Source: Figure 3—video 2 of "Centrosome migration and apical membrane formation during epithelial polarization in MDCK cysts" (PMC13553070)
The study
The authors grow single MDCK (dog kidney epithelial) cells in Matrigel, where a dividing cell can start a two-cell cyst, and perturb centrosomes and polarity proteins to ask how centrosome position, apical membrane proteins and polarity regulators depend on each other.

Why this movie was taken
It is the centrosome-depletion condition. The cells are p53 knockout, so that they can keep dividing, and were treated with centrinone, a PLK4 inhibitor that blocks centriole duplication, for 3 days before and then during Matrigel culture. Green is EGFP-Gp135, an apical membrane protein. Blue is SiR-DNA (nuclei). Magenta is not listed in the movie caption; the matching figure gives it as PACT-mKO1, a centrosome marker. A single panel shows a 3D view in a gridded box. Spinning-disk confocal stacks (0.5 µm z steps) were taken every 5 min, 24 time points. The printed clock (hours:minutes) runs from 00:00, the first frame of anaphase, to 01:55. Scale bar 10 µm.

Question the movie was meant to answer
Where is Gp135 during and after division in a cell treated to remove its centrosomes, and how does this change over time?

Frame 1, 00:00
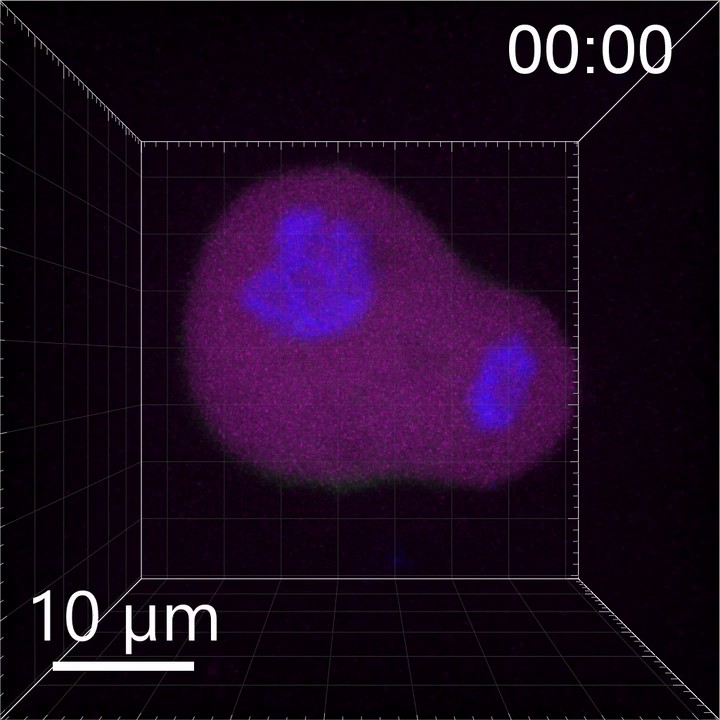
This is a single MDCK kidney epithelial cell dividing in Matrigel, the step that can found a two-cell cyst. Normally, Gp135 (podocalyxin) lies on the matrix-facing surface of single cells, then is internalised and delivered to the new contact between the daughters, where the lumen opens. In control cells, centrosomes usually move toward that site, so they could help direct the delivery. Here centrinone blocks PLK4, so centrioles are diluted out over successive divisions, and p53 loss lets the cells keep cycling. The test is whether Gp135 still finds the midzone, and how promptly and tightly.

The cell is in anaphase and beginning to cleave: two chromatin masses are already about 15 µm apart, and the cortex is indented between them. PACT-mKO1 is spread through the cytoplasm with no distinct focus, consistent with centrosome loss, though a dim focus could be hidden in this projection. Chromosomes have nonetheless separated, so a spindle probably assembled without centrosomes. One mass is broad and ring-like, the other a compact bar, and the lobes are unequal; tilt may explain the chromatin difference, but uneven segregation is possible. Gp135 is faint and peripheral, clearest along one outer edge near the furrow, with no accumulation between the future daughters.

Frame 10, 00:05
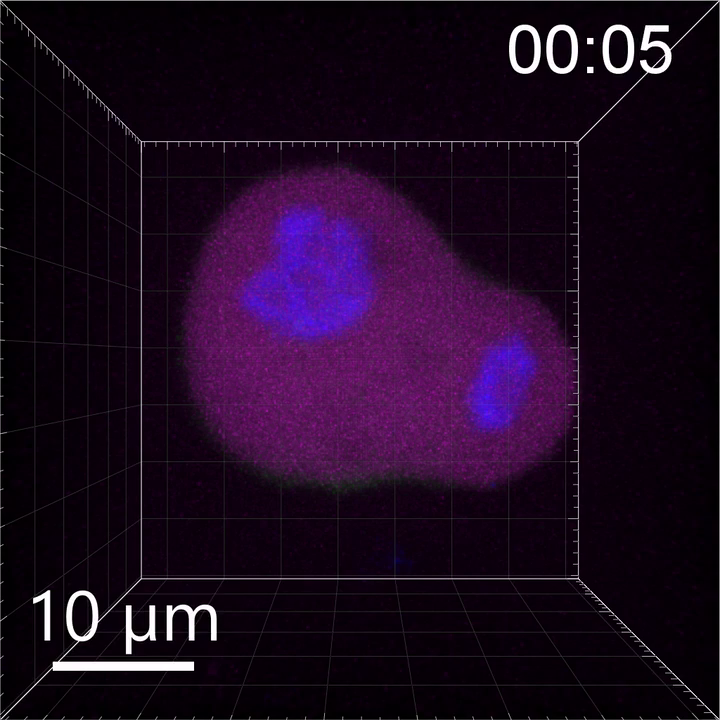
The dividing cell shows no change here, and this should not be read as a stall in cytokinesis. The chromatin masses, the furrow, the faint peripheral Gp135 and even the fine grain of the PACT-mKO1 signal all match 00:00, which living cytoplasm would not do over five minutes, so the movie is almost certainly still showing the first stack while the clock has moved on.

In other mammalian cells, five minutes from anaphase is usually enough for the furrow to deepen visibly and the chromatin to shift, so the cell itself has probably moved on unseen. This view therefore adds nothing about whether centrosome loss slows furrowing or Gp135 internalisation. It is also not a second, independent observation that PACT-mKO1 lacks a focus or that Gp135 is missing from the midzone; both still rest on the one earlier time point.

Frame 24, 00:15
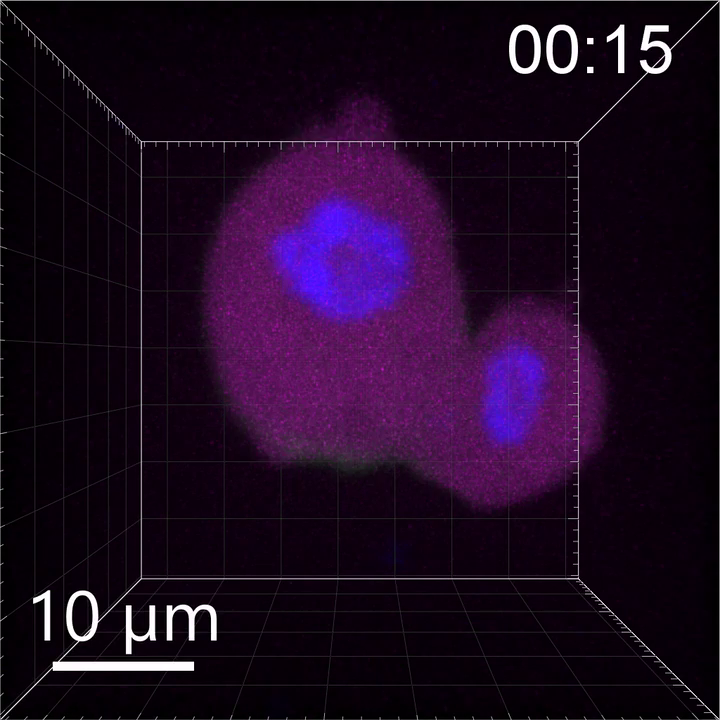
The cell is now cleaving in earnest. Its actomyosin ring has probably drawn one flank into a sharp cleft, while the opposite flank is only slightly indented, so a broad bridge still appears to join the two unequal lobes. One-sided ingression is common in normal divisions too (PMC12013513), so it cannot be pinned on centrosome loss. The larger lobe has pushed out a small bleb at its outer end, probably where a weakened polar cortex gives way to contractile pressure. The chromatin masses remain about 15 µm apart in projection. The larger is now a clear ring with an open centre, consistent with a telophase rosette seen face-on, which strengthens the tilt explanation without excluding unequal segregation.

Gp135 is still on the outer surface, but it has strengthened there: a strip about 8 µm long beside the shallower indentation, nearly twice as far above the cytoplasmic level as at 00:00. Cortex gathered by contraction, or membrane added to it, could do this. Nothing has built up between the daughters. PACT-mKO1 still shows no focus, now in a genuinely new stack. The same stack persisted through 00:10, so furrow speed cannot be timed here.

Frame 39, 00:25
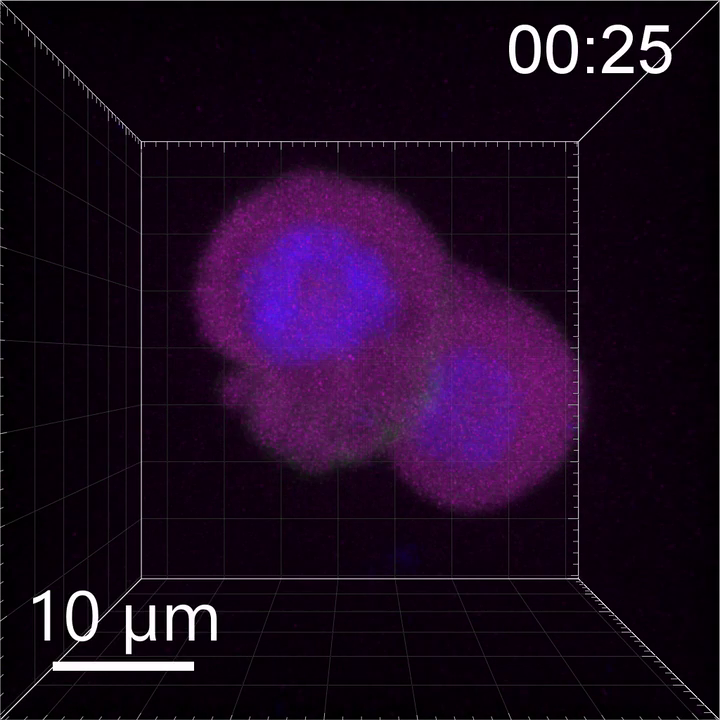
The division has passed from cleavage into early G1 reorganisation, and Gp135 has entered the contact. At 00:20 the larger daughter had pinched out a bulky lobe, without a nucleus, from the Gp135-bearing flank, and a first Gp135 streak lay about 7 µm inside the outline beside the smaller daughter. Now a thin line runs from the lobe's outer edge along nearly the whole contact, joining surface and contact Gp135. Surface protein folded in with the lobe and furrow would look like this; vesicle delivery could add to it.

The two centrosomes of the matching p53-knockout cell without centrinone each carry a bright Gp135 cloud from 00:10 onward. No such paired clouds are seen here and PACT-mKO1 has no focus, so this early contact signal has formed without that visible collecting step.

The daughters press together, the sharp notch is shallower, the bleb has retracted, and the nuclei are 13–14 µm apart, down from 15. Both chromatin masses are larger, smoother and dimmer in SiR-DNA, as expected when nuclei re-form. The lobe is probably a cortical bulge from uneven contractility, though multipolar cleavage is possible after centrosome loss.

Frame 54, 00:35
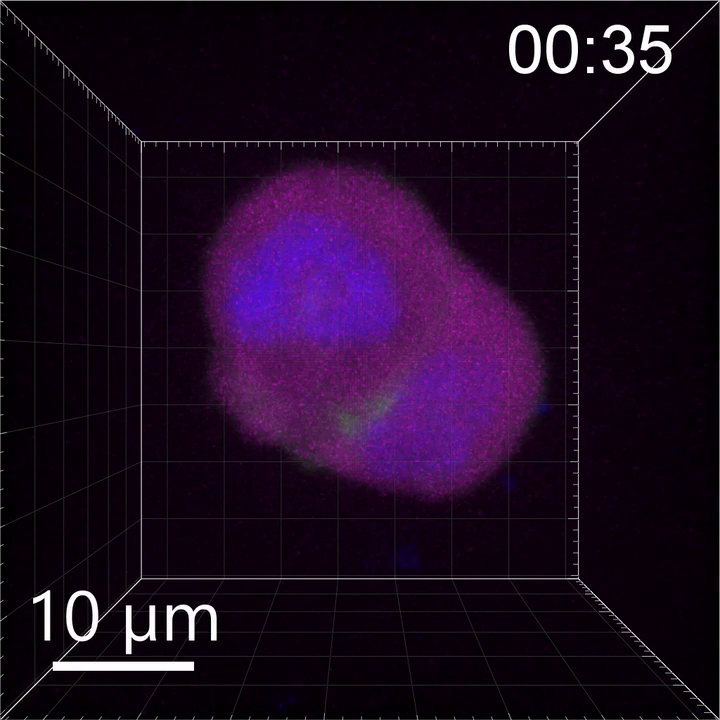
The daughters are flattening against each other, and Gp135 is gathering toward one end of their contact. At 00:30 it formed a line about 8 µm long, centred near the line joining the nuclei; it is now a brighter patch about 5 µm long, 4 µm to the matrix side of that line. Its persistence and strengthening make chance overlap in projection less likely. In other MDCK work, Rab11- and Rab35-positive vesicles deliver Gp135 to the cleavage site (PMC4822036); that probably contributes, but surface protein gathered by the closing contact is not excluded. Some Gp135 remains on the outer edge nearby.

A second, much fainter Gp135 signal has emerged in the hollow of the larger nucleus. It could be a small perinuclear endosome cluster, although surface signal overlapping in projection is possible.

The side lobe is merging into the larger daughter's outline without a nucleus of its own, favouring a transient bulge over multipolar cleavage. The smaller nucleus lies more obliquely, and the line joining the nuclei has turned by about 10°. PACT-mKO1 remains diffuse at both Gp135 sites, about half an hour after anaphase onset.

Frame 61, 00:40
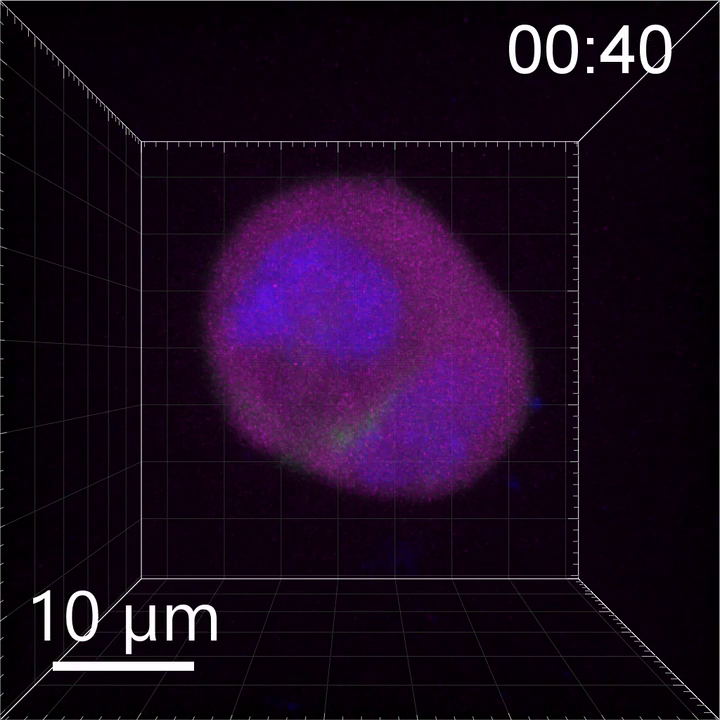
The daughters are compacting into a single rounded doublet, as epithelial sisters do when cadherin adhesion spreads their contact and cortical tension at the interface relaxes; that mechanism is inferred here. The remaining notch on the flank opposite the Gp135 patch has smoothed away, and the side lobe is absorbed into the larger daughter without a nucleus of its own, which further supports a transient bulge. The nuclei stay about 12 µm apart, so the change is mainly in cell shape.

Gp135 holds its place on the contact but does not increase. It now forms a thinner line beside the smaller nucleus, brightest at the end nearer the matrix, as though the patch were being drawn out with the flattening interface. It remains off-centre, with no open lumen visible, and faint Gp135 persists on the larger daughter's nearby outer edge, so clearance from the surface is incomplete.

The faint signal in the larger nucleus's hollow survives into this stack and reaches a little closer to the contact, so noise is less likely. PACT-mKO1 shows only pinpoint specks no larger than its grain, none at the Gp135 line.

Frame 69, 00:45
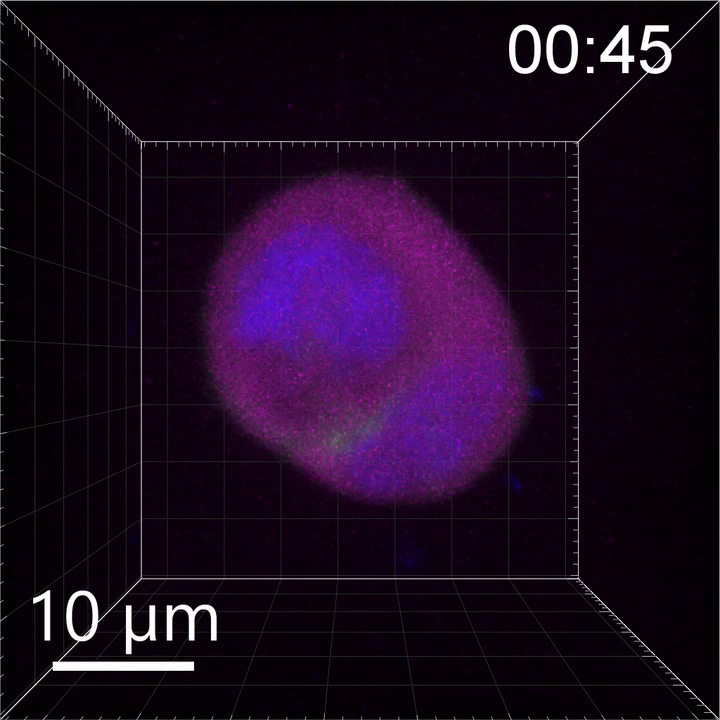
The sister pair holds its new apical site while its shape settles, so this is mostly consolidation. Gp135 stays on the contact beside the smaller nucleus, with the same length and width as at 00:40 and only a slight gain in brightness; it is still off-centre toward the nearby matrix and shows no dark gap that would mark a lumen. Slow delivery slightly ahead of removal would fit, but so small a step is uncertain. The matrix-facing surface next to the patch continues to lose Gp135, as it has at most steps since 00:15, which fits clearance there by internalisation or by drawing into the contact.

The faint Gp135 in the larger daughter now sits at an indentation in that nucleus's contact-facing edge, about 7 µm from the patch. A perinuclear endosome cluster could occupy such a hollow. The indentation may be a remnant of the ring-shaped telophase chromatin; missegregation could also give a lobed nucleus.

The nuclei keep their spacing. The brightest PACT-mKO1 speck at 00:40, over that nucleus, has not persisted, which argues for noise over a retained centrosome.

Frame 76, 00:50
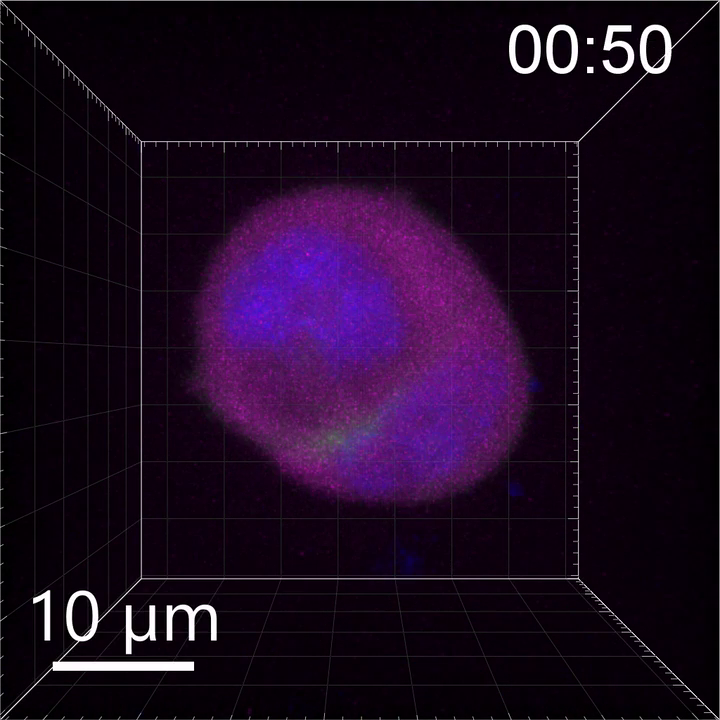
The sister pair is still consolidating, and Gp135 stays at the same off-centre stretch of contact beside the smaller nucleus. The band is slightly brighter and, if anything, a little longer and wider than at 00:45, a second small gain that fits slow accumulation, but it has not tightened. No dark gap marks a lumen. Fifty minutes after anaphase onset, the site is therefore stable without a visible centrosome focus.

The larger daughter is still remodelling its outer cortex: its far end has drawn in, its side has bulged outward, and a small, faint protrusion carrying a trace of Gp135 has appeared there, so surface clearance remains incomplete. This is probably cortical contractility or matrix probing. Its nucleus keeps the notch facing the contact, and the faint second Gp135 signal still lies in that notch, about 6 µm from the patch. The two have now kept company for several stacks, so an organelle cluster indenting the nucleus is possible, though either could simply occupy a hollow left by the telophase ring. One PACT-mKO1 speck over that nucleus is no more convincing than earlier noise.

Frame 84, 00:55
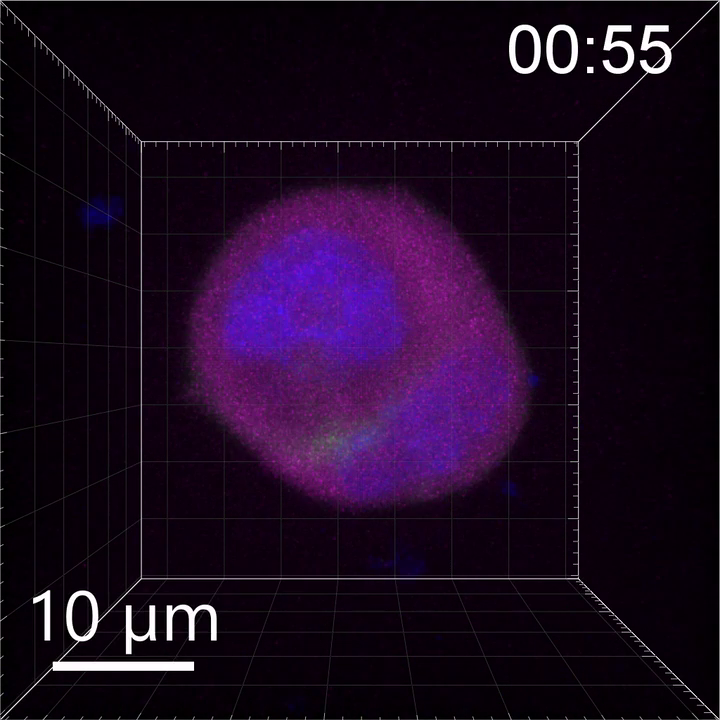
The sister pair keeps its apical site while its cortex and larger nucleus go on reshaping. Gp135 stays at the same off-centre stretch of contact beside the smaller nucleus, about as long and bright as at 00:50 but slightly wider, and no dark gap marks a lumen. Nearly an hour after anaphase onset the site is retained, without a clear further gain in this step.

The faint Gp135 at the larger nucleus's contact-facing edge stands out best so far against the nucleus. It has closed only slightly on the patch and is still between 5 and 6 µm away. Its long persistence makes an endosome cluster more plausible, but its depth cannot be read from this projection.

The flank nearest the patch has filled out and the opposite flank has drawn in slightly, making the doublet rounder. The small protrusion on the larger daughter is less distinct, which fits brief cortical activity. That daughter's nuclear notch is now shallower, with a dim centre inside the chromatin: nuclear rotation, a closing telophase ring or a nucleolus could explain it. The PACT-mKO1 speck has gone, favouring noise.

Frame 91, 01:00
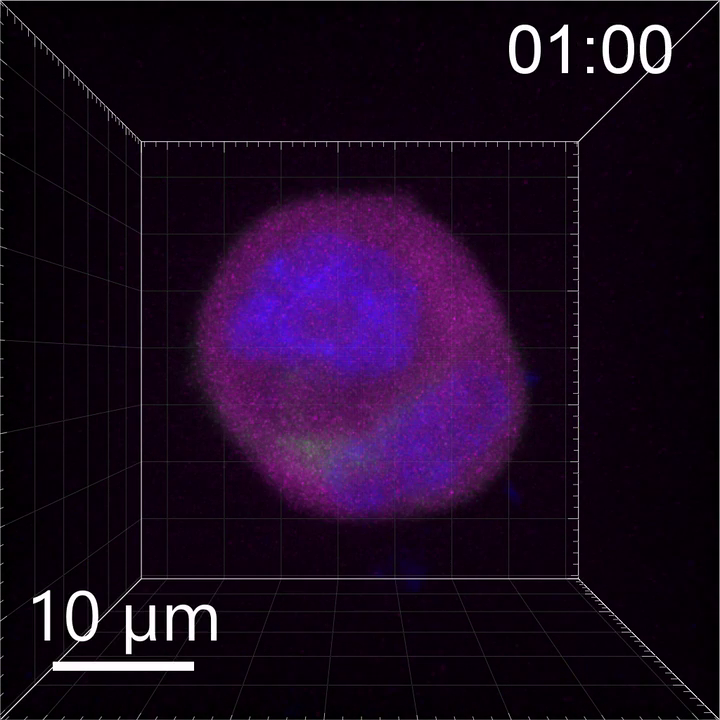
The sister pair still holds Gp135 at the contact, but the patch now spreads and lies nearer the matrix. It is broader without being dimmer, so the bright area has grown, and its brightest part is nearly 2 µm farther toward the outer edge, close to 7 µm from the line joining the nuclei. There is no dark gap to mark a lumen. That line has itself turned by about 6°, so part of the shift may be a small turn of the doublet; rotation of MDCK aggregates and other epithelial clusters in culture is known (PMC4686989 and references there). The patch moves further than the nuclei, so Gp135 may also be spreading along the interface.

The faint second Gp135 signal now extends out of the larger nucleus's edge as a thin streak toward the patch, its peak about 5 µm away. Perinuclear carriers moving toward the contact would look like this, though overlap in projection remains possible.

The larger nucleus has lost its notch just as this streak leaves it, so the notch was not a fixed lobe; missegregation is still not excluded. PACT-mKO1 shows no persistent focus.

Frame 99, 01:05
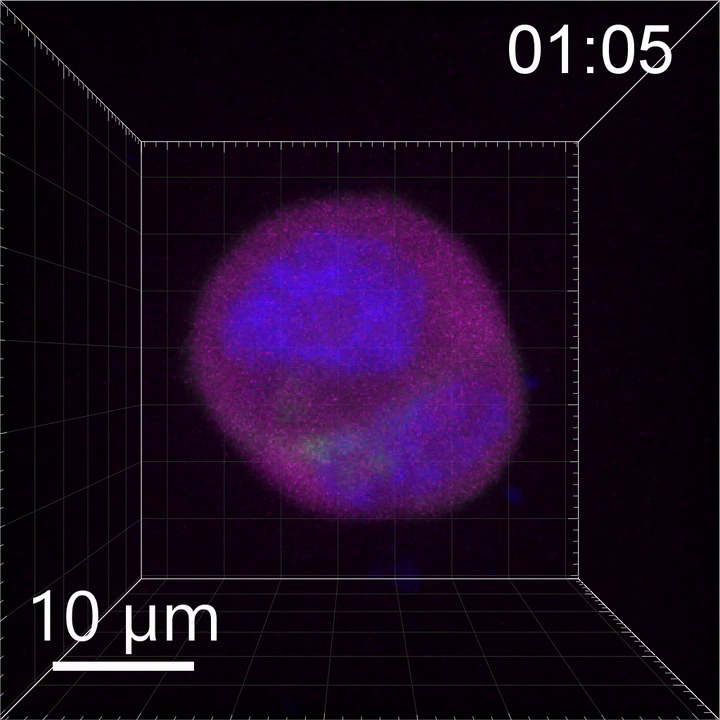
The larger daughter's second Gp135 pool now lies clear of its nucleus, about 3 µm from the main patch, where it was 5 µm away at 01:00. The faint signal began in the nuclear hollow 8 µm from the patch at 00:40, so it has approached the contact step by step, the direction expected of endosomes bringing Gp135 to the apical site. Identity by continuity is probable rather than certain, and no fusion is seen.

The main patch stays at the same position and is narrower, about 5 by 2 µm, without becoming brighter. Weaker Gp135 now also reaches over the smaller nucleus as two small spots. The drift toward the matrix did not continue, and no dark gap marks a lumen. A faint rim on the larger daughter's outer edge shows clearance is still incomplete.

The smaller nucleus looks rounder and the larger one's contact-facing edge flatter, and the line joining them turns only 2–3°. PACT-mKO1 has no focus beside either Gp135 pool, so any such movement is happening without a visible centrosome.

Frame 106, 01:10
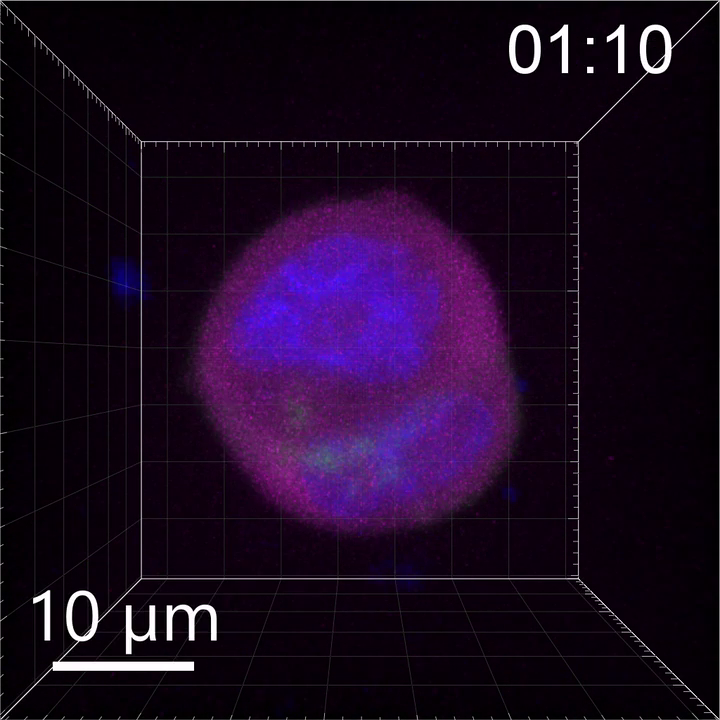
The doublet turns while Gp135 shifts back along the contact. The line joining the nuclei rotates by about 10° in this step, the largest since the daughters compacted and in the same sense as before, with the nuclei moving about 1 µm in opposite lateral directions. Matrix-driven rotation of the pair is a likely cause, though tilt could contribute. The brightest Gp135 moves more than 1 µm away from the outer matrix edge, to about 5 µm from that line, reversing the earlier drift. It is part of a band about 6 µm long along the contact-facing edge of the smaller nucleus, with no dark gap to mark a lumen.

The second pool in the larger daughter is brighter and tighter, 3–4 µm from the patch. Its survival and gain in contrast make an endosomal cluster more plausible than surface overlap, but its approach has paused.

The larger daughter's outer end pushes out a blunt bulge, probably from cortical contractility. Its nucleus shows brighter chromatin clumps around a dim centre, compatible with a nucleolus. PACT-mKO1 shows no focus beside either Gp135 pool.

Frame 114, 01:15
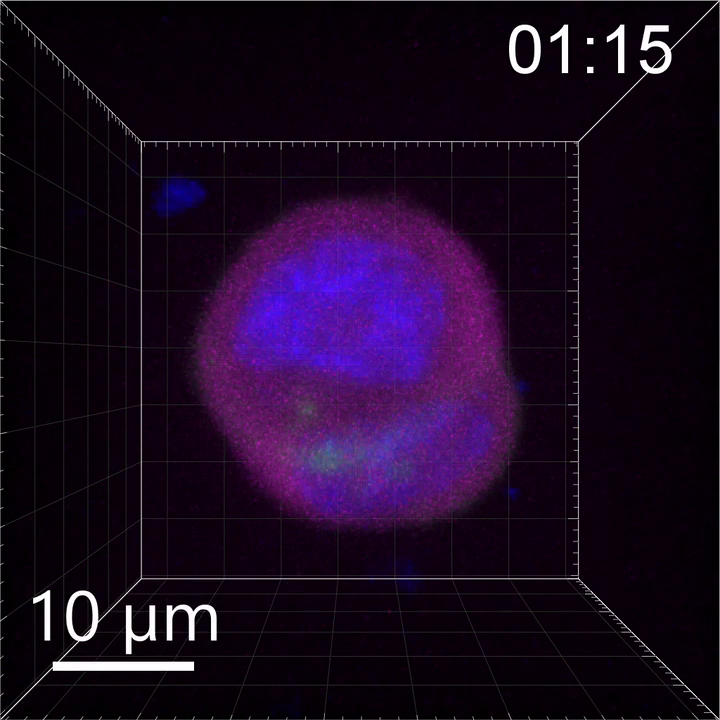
The sister pair adds Gp135 at the contact without moving it. The main site stays in place and remains a band about 6 µm long, but its brightest end is brighter and the area of strong signal has grown a little. Continued delivery would explain this, as would gathering of dispersed Gp135. The dimmer tail still lies over the smaller nucleus, so the apical zone is not yet compact, and no dark gap marks a lumen.

The second pool in the larger daughter is now a discrete spot about 1 µm across and slightly brighter, still 3–4 µm from the patch. Its compactness strengthens the endosomal reading, but it has not approached further, so delivery is not shown. PACT-mKO1 has no focus beside it, so any such cluster has formed without a visible centrosome.

The larger daughter's blunt outer bulge has retracted, consistent with transient cortical contractility, and its chromatin looks slightly more even. The nuclei barely move, and the line joining them turns only about 3°, in the same sense as in the previous steps.

